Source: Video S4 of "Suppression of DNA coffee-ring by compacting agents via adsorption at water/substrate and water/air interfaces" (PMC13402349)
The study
The authors dry small sessile drops of DNA solution on glass substrates of different wettability and charge, with varying amounts of the DNA-compacting agents poly-L-lysine (PLL) or spermine, and examine the deposits. No cells are involved.

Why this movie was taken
To watch DNA directly while a drop evaporates. A 0.8 µL water drop holds λ-phage DNA (25 µg/mL), already aggregated with 100 µM PLL (in charge), on untreated hydrophilic glass. DNA is labelled with the fluorescent dye YOYO-1 (0.13 µM), so bright signal reports DNA. Single-panel greyscale fluorescence on an inverted microscope; for S4 the focus is kept at the substrate surface. The video is accelerated; the clock at top right is min:s, from 00:00 (deposition) to 11:37. Scale bar 0.4 mm.

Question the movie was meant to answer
Where are the DNA aggregates during evaporation, how do they move, and where are they left once the drop is dry?

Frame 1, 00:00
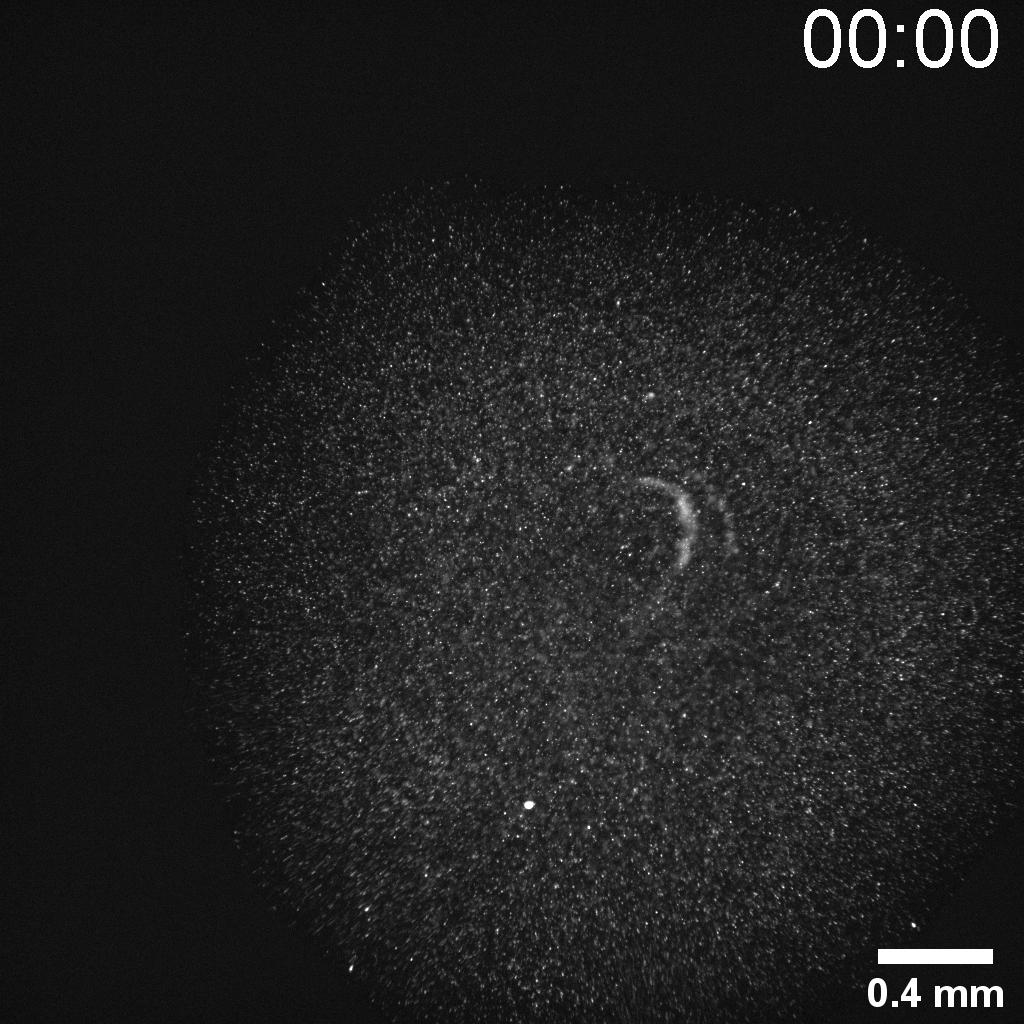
This system has no cells, only λ-phage DNA, 48.5 kbp molecules that would each stretch to about 16 µm, condensed by the polycation poly-L-lysine in an evaporating drop. PLL's lysines neutralise the DNA's phosphates, so chains collapse and join into aggregates. At 25 µg/mL the DNA carries roughly 76 µM phosphate, so 100 µM PLL charge is a slight excess, and the aggregates are probably weakly positive and attracted to negatively charged bare glass. In other drying drops with a pinned edge, evaporation drives flow toward the rim and leaves a coffee ring. The experiment tests whether that flow carries the aggregates outward or whether they are held on the glass first.

At deposition the DNA is already aggregated: YOYO-1 marks thousands of separate specks rather than an even haze, spread over the whole visible footprint with no bright ring at the edge. The drop has spread to about 3 mm, implying a thin cap with a low contact angle, as expected on hydrophilic glass. Blurred arcs near the middle are DNA-rich patches, perhaps left by pipetting or lying above the focal plane; one large bright body is probably a big clump. A single frame cannot show which specks are adsorbed and which are still suspended.

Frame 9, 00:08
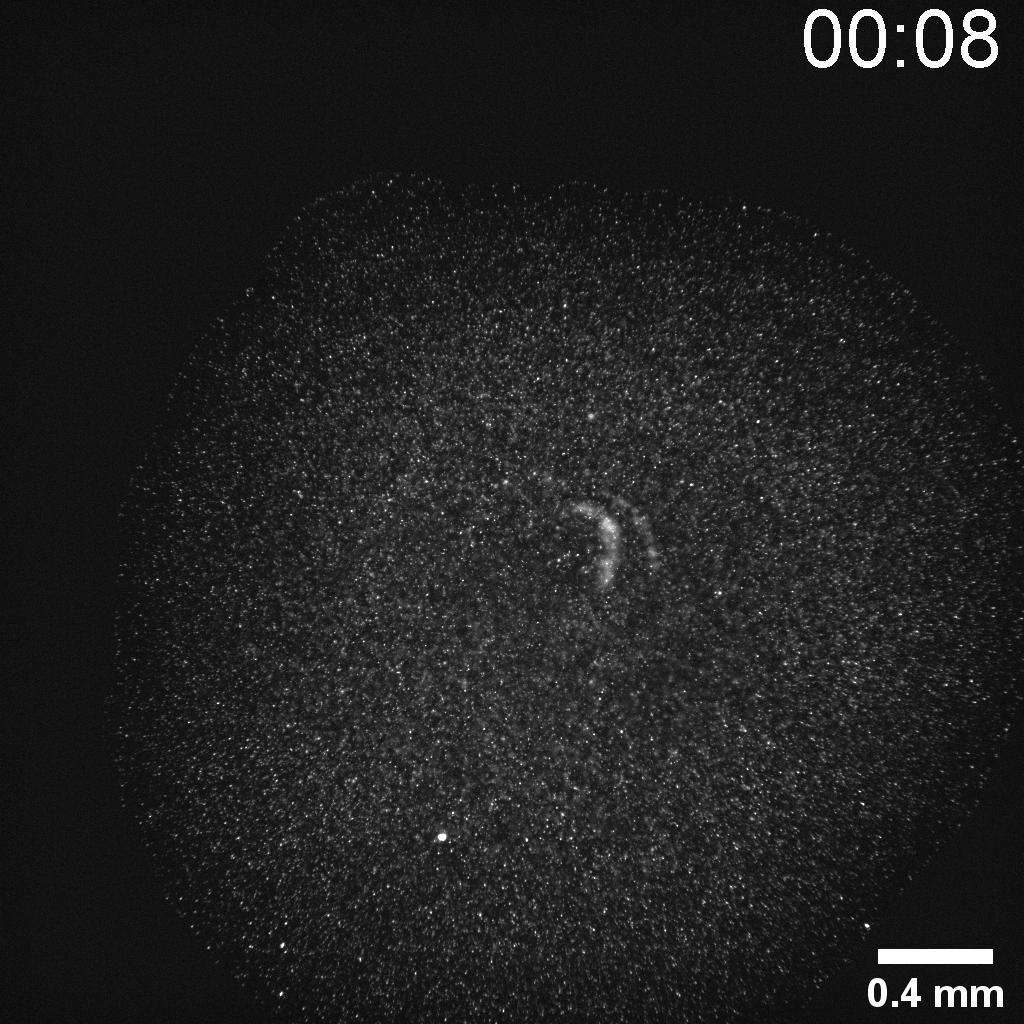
The drop is still finishing its spread over the wettable glass, and the liquid carries suspended DNA aggregates with it. In the first 4 s the left and lower-left margin creeps outward by a little under 0.1 mm, while the large clump travels about 0.15 mm the same way, near 40 µm/s. Neighbouring aggregates smear into streaks along this direction. This is far faster than diffusion of such large particles, so it is bulk flow, probably capillary spreading rather than evaporation.

Between 4 and 8 s almost everything shifts sideways together, edge included, so most of that is probably a stage move. Relative to the margin, the clump has nearly stopped, and may have settled or simply lost its driving flow. The DNA-rich arcs still drift slightly and look lumpier, suggesting they are suspended rather than adsorbed. An aggregate near the opposite edge stays fixed relative to it, so that side is probably pinned. No DNA ring has formed.

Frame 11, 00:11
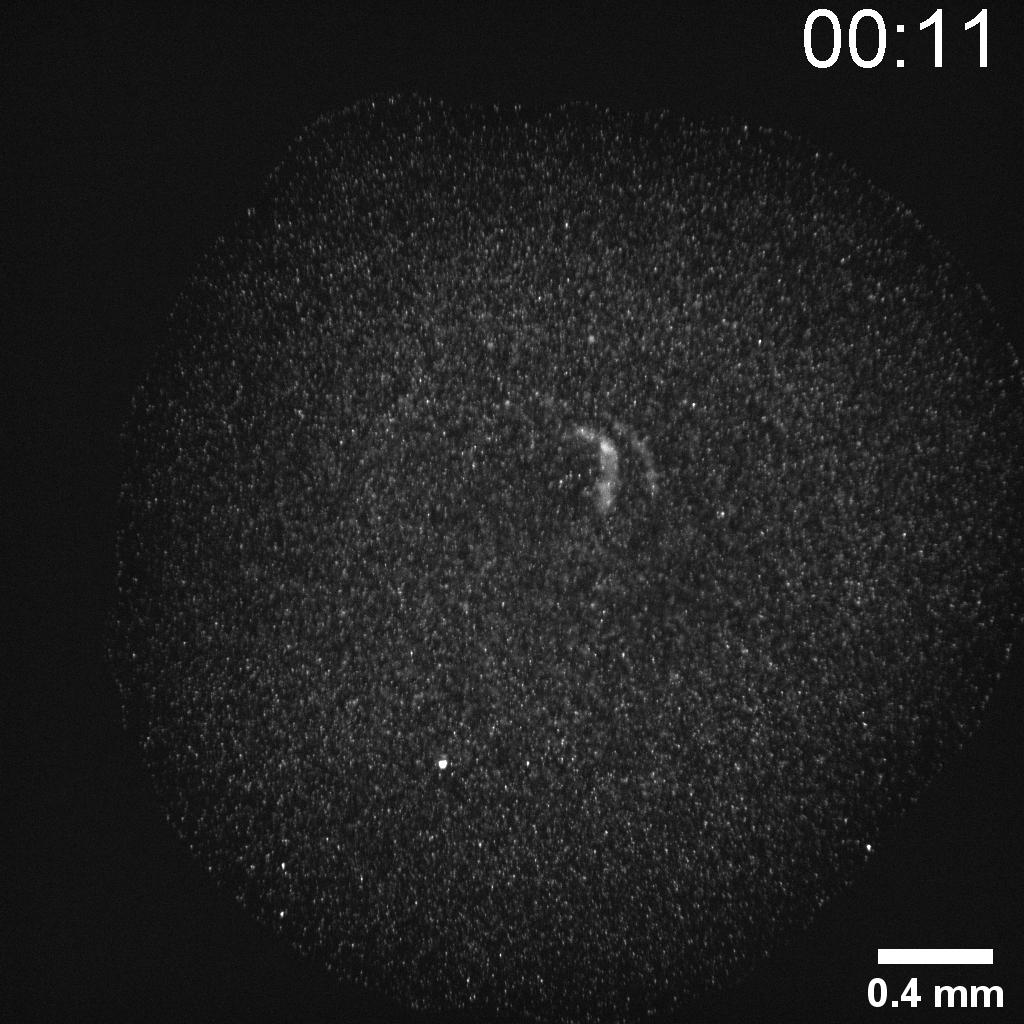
Spreading has essentially stopped, and the drop now sits as a nearly circular, thin cap with its DNA aggregates dispersed throughout. Almost all the displacement is shared by the rim and interior, so the stage was moved again, and the vertical streaking of the aggregates is smear from that move rather than flow. After allowing for it, the margin keeps the same outline, consistent with a pinned contact line.

With the whole rim nearly in view, the footprint is about 3.2 mm across. For 0.8 µL, a spherical cap that wide would be only about 0.2 mm high, with a contact angle near 14°.

The large DNA clump lags the rim's shift by roughly 20 µm, toward its nearest edge, so it is probably still mobile rather than firmly adsorbed, though far slower than before. The DNA-rich arcs keep their shape and almost their place, so they may be suspended in slow liquid or already settled. YOYO-1 shows no ring of DNA at the rim.

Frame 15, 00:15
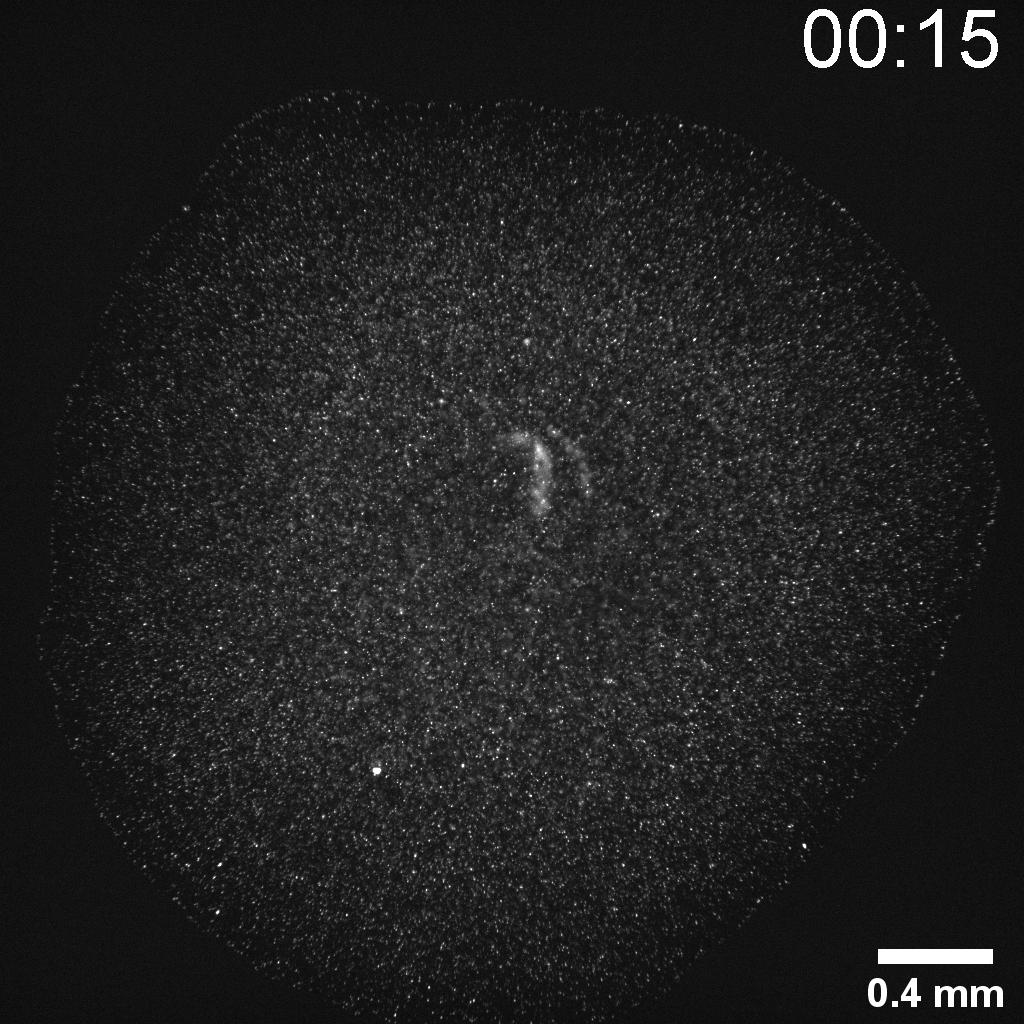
The DNA aggregates stay spread through a drop whose edge is now pinned, with only slow drift inside it. Rim aggregates and the margin shift together by about 0.23 mm, so that is another stage move. The clump does not quite follow: it moves about 25–30 µm toward its nearest rim in roughly 4 s (6–8 µm/s), strengthening the view that it is still mobile, carried by weak residual or outward flow.

The DNA-rich arcs also lag slightly, by at most 20 µm, and look grainier, so their aggregates are probably nearing the focused glass surface, though steadier focus would look similar. With the stage smear gone, central aggregates are round while peripheral ones are drawn out roughly radially. That would fit evaporation-driven outward flow, but off-axis lens blur gives the same pattern.

The whole width is now visible at about 3.3 mm, slightly above my earlier 3.2 mm, making the contact angle nearer 12–13°. Scattered aggregates mark the edge, but no DNA ring has formed.

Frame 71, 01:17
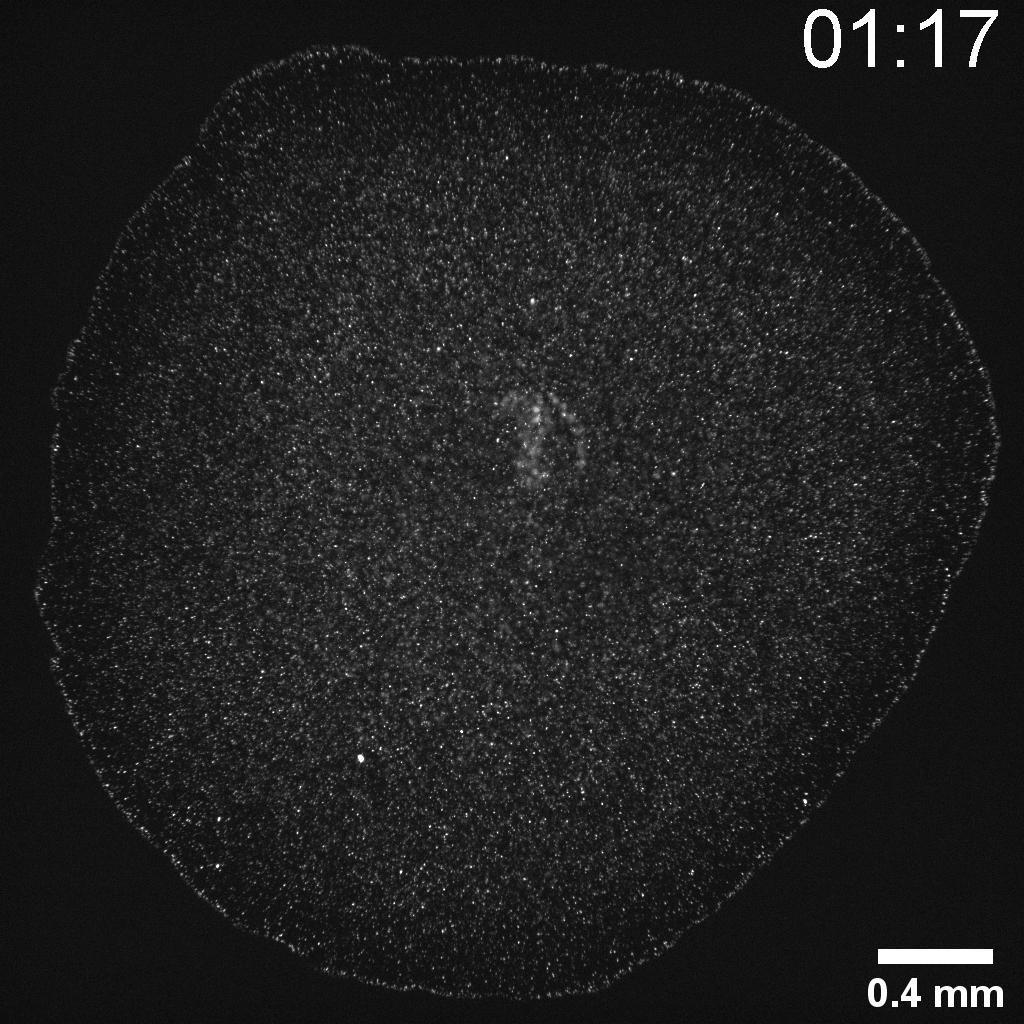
Evaporation is now drawing liquid and DNA aggregates outward while the contact line stays pinned. After early stage moves the footprint keeps its 3.3 mm outline, and specks in the outer 0.3 mm stream toward the edge at about 3–6 µm/s, fastest near the rim, with no matching inward stream among those in focus. A thin, beaded line of YOYO-1 signal builds around most of the rim, the first sign of a coffee ring; aggregates are reaching it, so sharper focus is not the main cause.

Relative to the rim, the large clump moves about 0.12 mm outward. It slows from roughly 12 µm/s in the first 4 s to about 1 µm/s, probably because residual spreading flow fades or it sinks into slower liquid near the glass.

The central arcs shift only about 15 µm, while their haze breaks up into dots. That could mean settling toward the glass, but slow flow at the drop's middle would look much the same. Elsewhere in the interior fewer than one speck in ten keeps its place for 44 s, so little DNA there is firmly adsorbed yet; most still lies across the interior.

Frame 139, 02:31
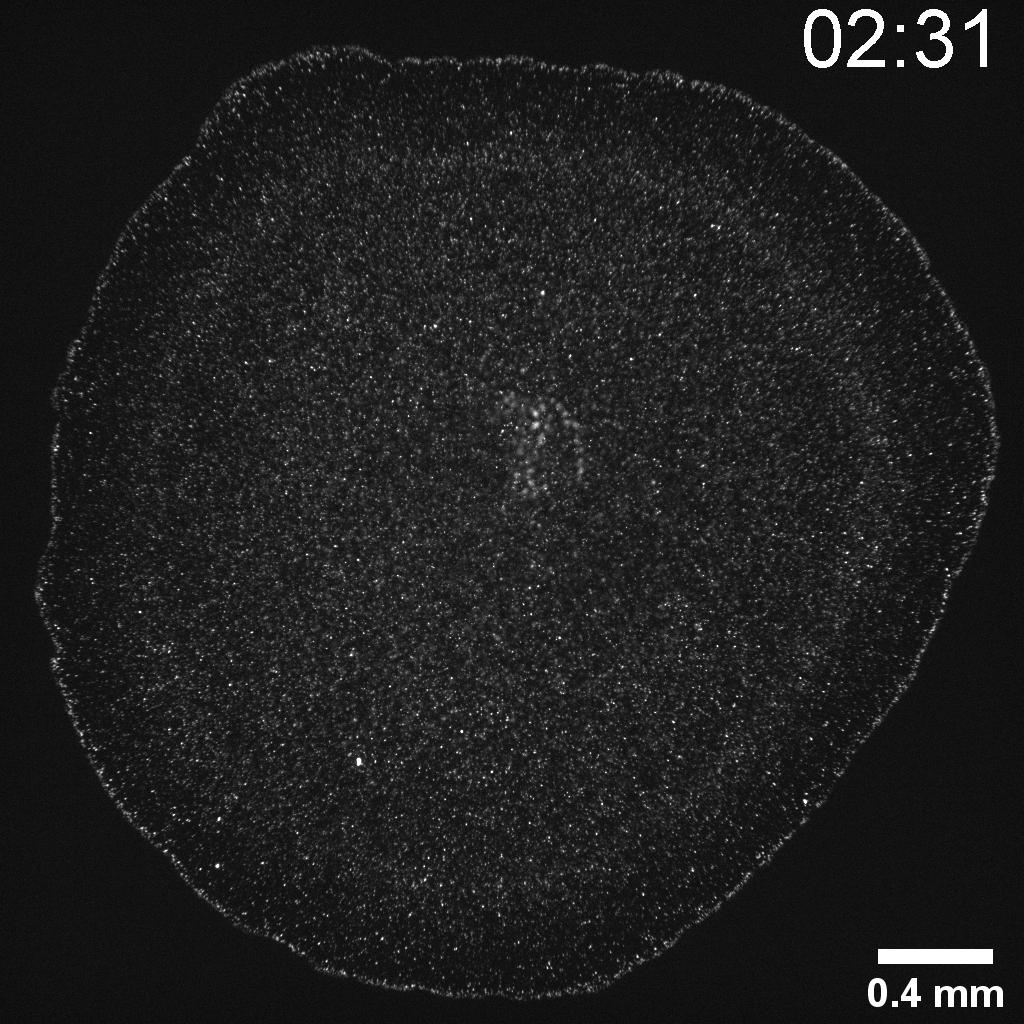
Evaporation is now redistributing the suspended DNA inside a drop whose edge stays pinned. A zone about 0.3 mm wide just inside the rim, sparse from early on, keeps roughly the same signal while a DNA-rich band builds along its inner border, 0.35–0.4 mm from the edge. The beaded YOYO-1 line at the rim becomes brighter and more continuous.

Mobile specks move outward throughout, at about 1 µm/s near the band and 3–4 µm/s in the sparse zone. Liquid that speeds up toward a thin edge helps keep that zone sparse, but does not readily explain the band. In other water drops, surface-tension (Marangoni) flow carries particles inward along the liquid surface to an inner ring (PMC9536018). That could apply here, but no inward stream appears among specks in focus at the glass, and the upper liquid is not resolved. Overall dimming may be partly YOYO-1 bleaching.

The large clump creeps a last 10–15 µm and stops by about 01:40, while a bright aggregate beyond the arcs moves about 40 µm outward. Close to the rim a growing share of aggregates stays fixed, probably adsorbed. The central arcs loosen further into dots and lengthen slightly, so part of that DNA is probably still mobile.

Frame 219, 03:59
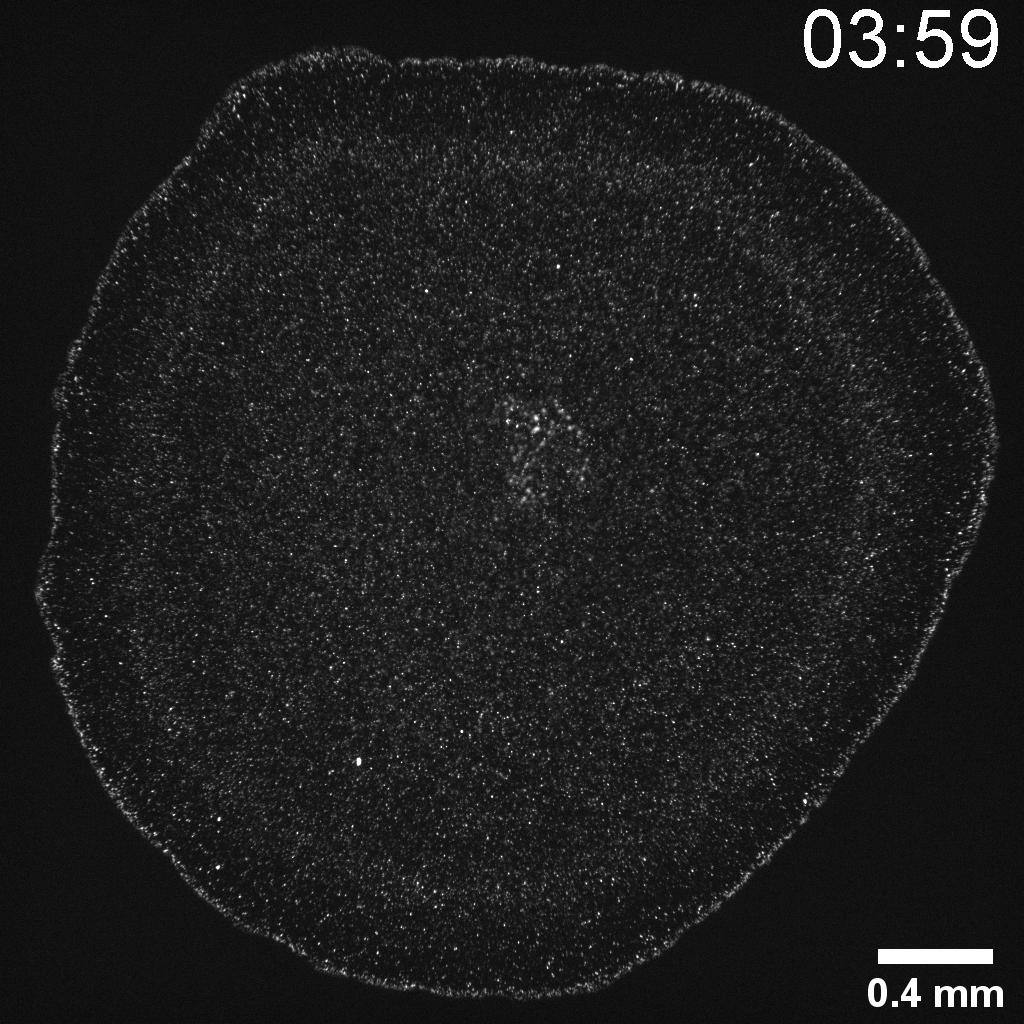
Evaporation keeps driving outward flow beneath a pinned edge, and a suspended aggregate speeds up while others stay put. The bright aggregate beyond the central arcs travels about 0.11 mm, mostly outward, accelerating from roughly 0.8 to 1.6 µm/s; it averaged 0.6 µm/s before. This is expected as a pinned drop thins, because replacement liquid must pass through a shallower layer, though the aggregate may also have changed height.

The large clump remains at rest, so it is probably held on the glass. Within 0.15 mm of the rim about half of the aggregates now keep their place for 44 s, against 10–15% over most of the interior: capture by the glass is strongest near the edge and slow elsewhere.

The beaded DNA line at the rim becomes denser. The DNA-rich inner band persists and becomes more complete, shifting only some 50 µm rimward. Mobile specks on both sides of it still move outward, so a meeting zone of flows, if there is one, would have to involve liquid above the focused layer. The central patch resolves further into dots; its brightest aggregates hardly move, while its lower end shifts roughly 25 µm toward the drop's middle. Most DNA still lies in the interior.

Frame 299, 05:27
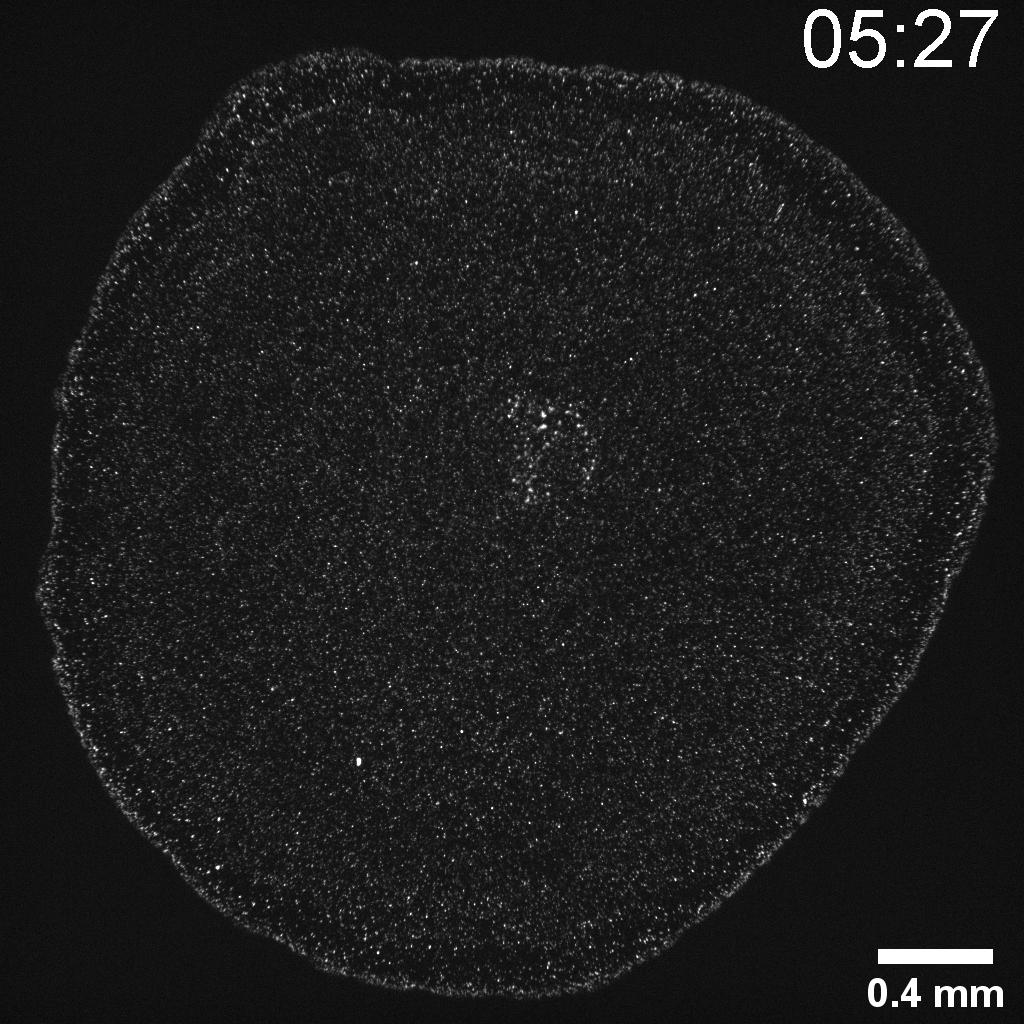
Outward transport of DNA is now winning inside the still-pinned drop. The DNA-rich inner band spreads toward the rim, by roughly 0.2 mm on the clearest side, and becomes more diffuse, so the sparse zone outside it narrows. If the band marks where outward flow meets a return flow higher in the liquid, that recirculating cell is probably shrinking as the drop thins, though a weakening return flow could do the same.

The bright aggregate beyond the central patch covers about 0.19 mm, mostly outward, averaging 2.1 µm/s and faster in the second half, while a neighbour moves about 0.1 mm. This continued acceleration supports capillary flow through a thinning layer.

The large clump and several rim aggregates stay fixed, as adsorption predicts; close to the rim about 60% of aggregates now hold their place for 44 s, but across the interior only about 15–20% do. The central patch opens into separate dots, and both its left side and its right arc shift together by 25–30 µm, so it is not firmly bound. DNA thickens modestly just inside the rim, but most still lies in the interior.

